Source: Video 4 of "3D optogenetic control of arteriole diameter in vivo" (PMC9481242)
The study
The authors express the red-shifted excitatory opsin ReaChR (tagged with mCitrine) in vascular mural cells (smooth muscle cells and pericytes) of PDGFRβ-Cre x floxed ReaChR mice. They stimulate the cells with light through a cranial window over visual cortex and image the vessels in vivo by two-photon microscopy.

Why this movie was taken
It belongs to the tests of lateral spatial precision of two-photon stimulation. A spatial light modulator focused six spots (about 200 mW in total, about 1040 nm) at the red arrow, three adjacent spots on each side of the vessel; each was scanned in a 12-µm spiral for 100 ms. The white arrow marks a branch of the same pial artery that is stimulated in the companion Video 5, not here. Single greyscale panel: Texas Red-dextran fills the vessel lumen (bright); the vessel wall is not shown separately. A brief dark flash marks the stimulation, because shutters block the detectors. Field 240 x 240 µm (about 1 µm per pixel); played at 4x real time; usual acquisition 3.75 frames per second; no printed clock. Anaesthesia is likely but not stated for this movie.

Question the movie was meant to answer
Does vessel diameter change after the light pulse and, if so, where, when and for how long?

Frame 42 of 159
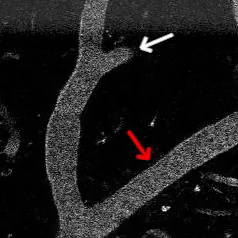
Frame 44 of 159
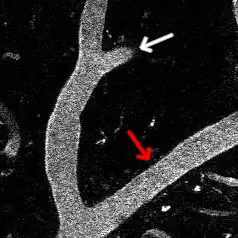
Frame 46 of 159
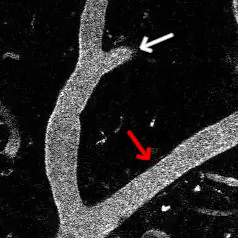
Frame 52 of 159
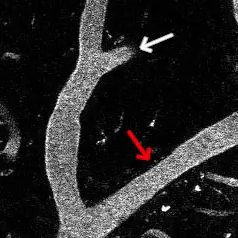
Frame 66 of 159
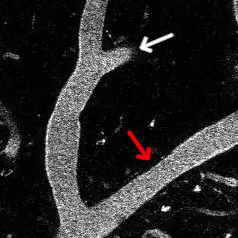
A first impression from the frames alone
The constricted stretch is longer than the illuminated stretch and lopsided, reaching farther away from the fork. Seen: within the first images after the flash both walls move in over about 70 µm. The narrowing extends about 50 µm beyond the arrow but only about 20 µm toward the fork. Three adjacent 12-µm spirals per side would cover roughly 36 µm (calculated from the background). Established: arterial smooth muscle and endothelium are coupled by gap junctions. Inference: current may spread to neighbouring rings and be lost into the large fork. Off-centre spots, out-of-focus excitation, uneven opsin expression or lower resting tone beyond the arrow could give the same pattern. The side away from the fork was wider at rest, so it had more room to shorten.

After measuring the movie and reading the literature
Constriction outreaches the light; lopsidedness mostly misplaced arrow
In one recording, a brief light pulse narrowed nearly twice the length of brain artery that the light spots covered, and the stretch looks strongly lopsided mainly because the movie's arrow sits about 10 micrometres to one side of the true centre of the light.

This rests on one movie of one vessel, and the tests that would show cause (moved spots, graded power, gap-junction block, a measured light footprint) cannot be run on it.

After the pulse the targeted limb narrows quickly: over the lit part, 10% by frame 46, 21% at frame 58, and nearly back by frame 76. Both walls move. The same limb is flat within about 2% when another branch is lit (Video 5).

The first reader's first claim, that the constricted stretch is longer than the lit stretch, is right. It spans about 71 um at half depth and about 93 um at the 5% level; three spots per wall cover 36-40 um. Parts just outside the spots narrow by 7-13%, starting in the same image as the lit part. The source already reports such spread, from about 25 to 75 um as power rose from 5 to 150 mW (Figure 5), and Figure 4H shows it at this site.

The second claim, lopsidedness away from the fork, is mostly due to the arrow. From the arrow tip, the half-depth limits are about 22 um toward the fork and 49 um away. But Figure 4F draws the spots on this field, and registering it to the movie puts their centre 9.8 um beyond the tip. From there the 5% limits are 45 and 48 um and the centroid is 1.7 +/- 0.9 um off.

Full symmetry is not upheld. The half-depth limit is still 6-12 um farther on the far side in 7 of 12 images, frames 46-58, and Figure 4H seems to lean the same way. Mean narrowing, however, is greater on the far side in only 6 of 12 images, by less than one percentage point, and from frame 60 to 80 it is greater on the fork side in 11 of 11. A registration error of a few micrometres, or uneven tone, muscle or opsin, would suffice; none of these can be seen here. Loss of current into the fork is not favoured: the fork side relaxes last, and another vessel (Figure 5D) leans toward its fork.

The excess length is best explained, by inference, by excitation outside the drawn circles at high power plus short-range coupling between rings; the movie cannot divide the two. The source shows off-wall light acting at 200 mW, and non-regenerative depolarisation is known to fade quickly along arteries. The legends disagree on power (~70 mW in Figure 4H, ~200 mW in Video 4). Overall, this is an ordinary result that the paper already shows.

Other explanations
A. Current spreads by gap junctions and is lost into the large fork, shortening the fork side (first reader). For: a far-side lean in 7 of 12 images. Against: -5% limits equal; the fork side lets go last in 11 of 11 images from frame 60; Fig 5D leans toward its fork. Probability 0.1.
B. Uneven resting tone, muscle or opsin beyond the arrow. For: the limb widens from 27-28 to 31 um where the far shoulder sits, and that part recovers first. Against: wall and opsin not shown. Probability that it explains the residual skew 0.45.
C. Spots uneven relative to the walls. Fig 4F shows the first upper spots mostly outside the wall and the lower row on or just inside it. Could shift the profile by a few um; 0.3 as a contributor.
D. Registration error. A 4-um error would remove most of the half-maximum skew or double it; it cannot bring the centre back to the arrow. Contributor 0.3.
E. Measurement artefact. Against: three thresholds agree, drift <0.2 px, same limb flat in Video 5. For: distant 'control' parts of this limb also shift by 1-5.5%, and the left limb by 0-5%, so the -5% limits may be a little too wide. Probability that it makes the finding: 0.03.
F. Laser injury. ~200 mW is near the stated damage threshold. Against: recovery within seconds; no leak seen; the YFP figure plots no constriction up to 330 mW. Probability 0.05.

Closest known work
Nearest: the source, PMC9481242 (opened): same site in Fig 4F/H, same lengthening with power in Fig 5. Left over as new: only a left-right and time-resolved profile of one vessel. PMC6169741 (opened in part): rat mesenteric artery; a brief KCl pulse gives only local calcium (~200 um), non-regenerative depolarisation decays rapidly, regenerative spread runs either way without rectification. Same: short-range spread; differs in vessel, stimulus and scale. PMC7201096 (opened in part): ChR2 in brain pericytes; no along-arteriole profile in the passages found. PMC7431600 (search abstract only): conducted constriction over several 100 um in renal arterioles.

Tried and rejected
Arrow as stimulus centre: rejected by the Fig 4F registration. Threshold or brightness artefact: rejected by three thresholds, although the 44-50 window alone was unstable at 0.65. Fork as electrical sink: not favoured. Full symmetry: also not upheld, see the counts in a check. Fig 5-video 1 tracing failed on noise and was redone on averaged images. One stretch of the left limb at its branch point and the YFP right limb gave impossible diameters and were ignored. Five literature searches found no directional profile of optogenetic constriction along a brain arteriole; limited search.

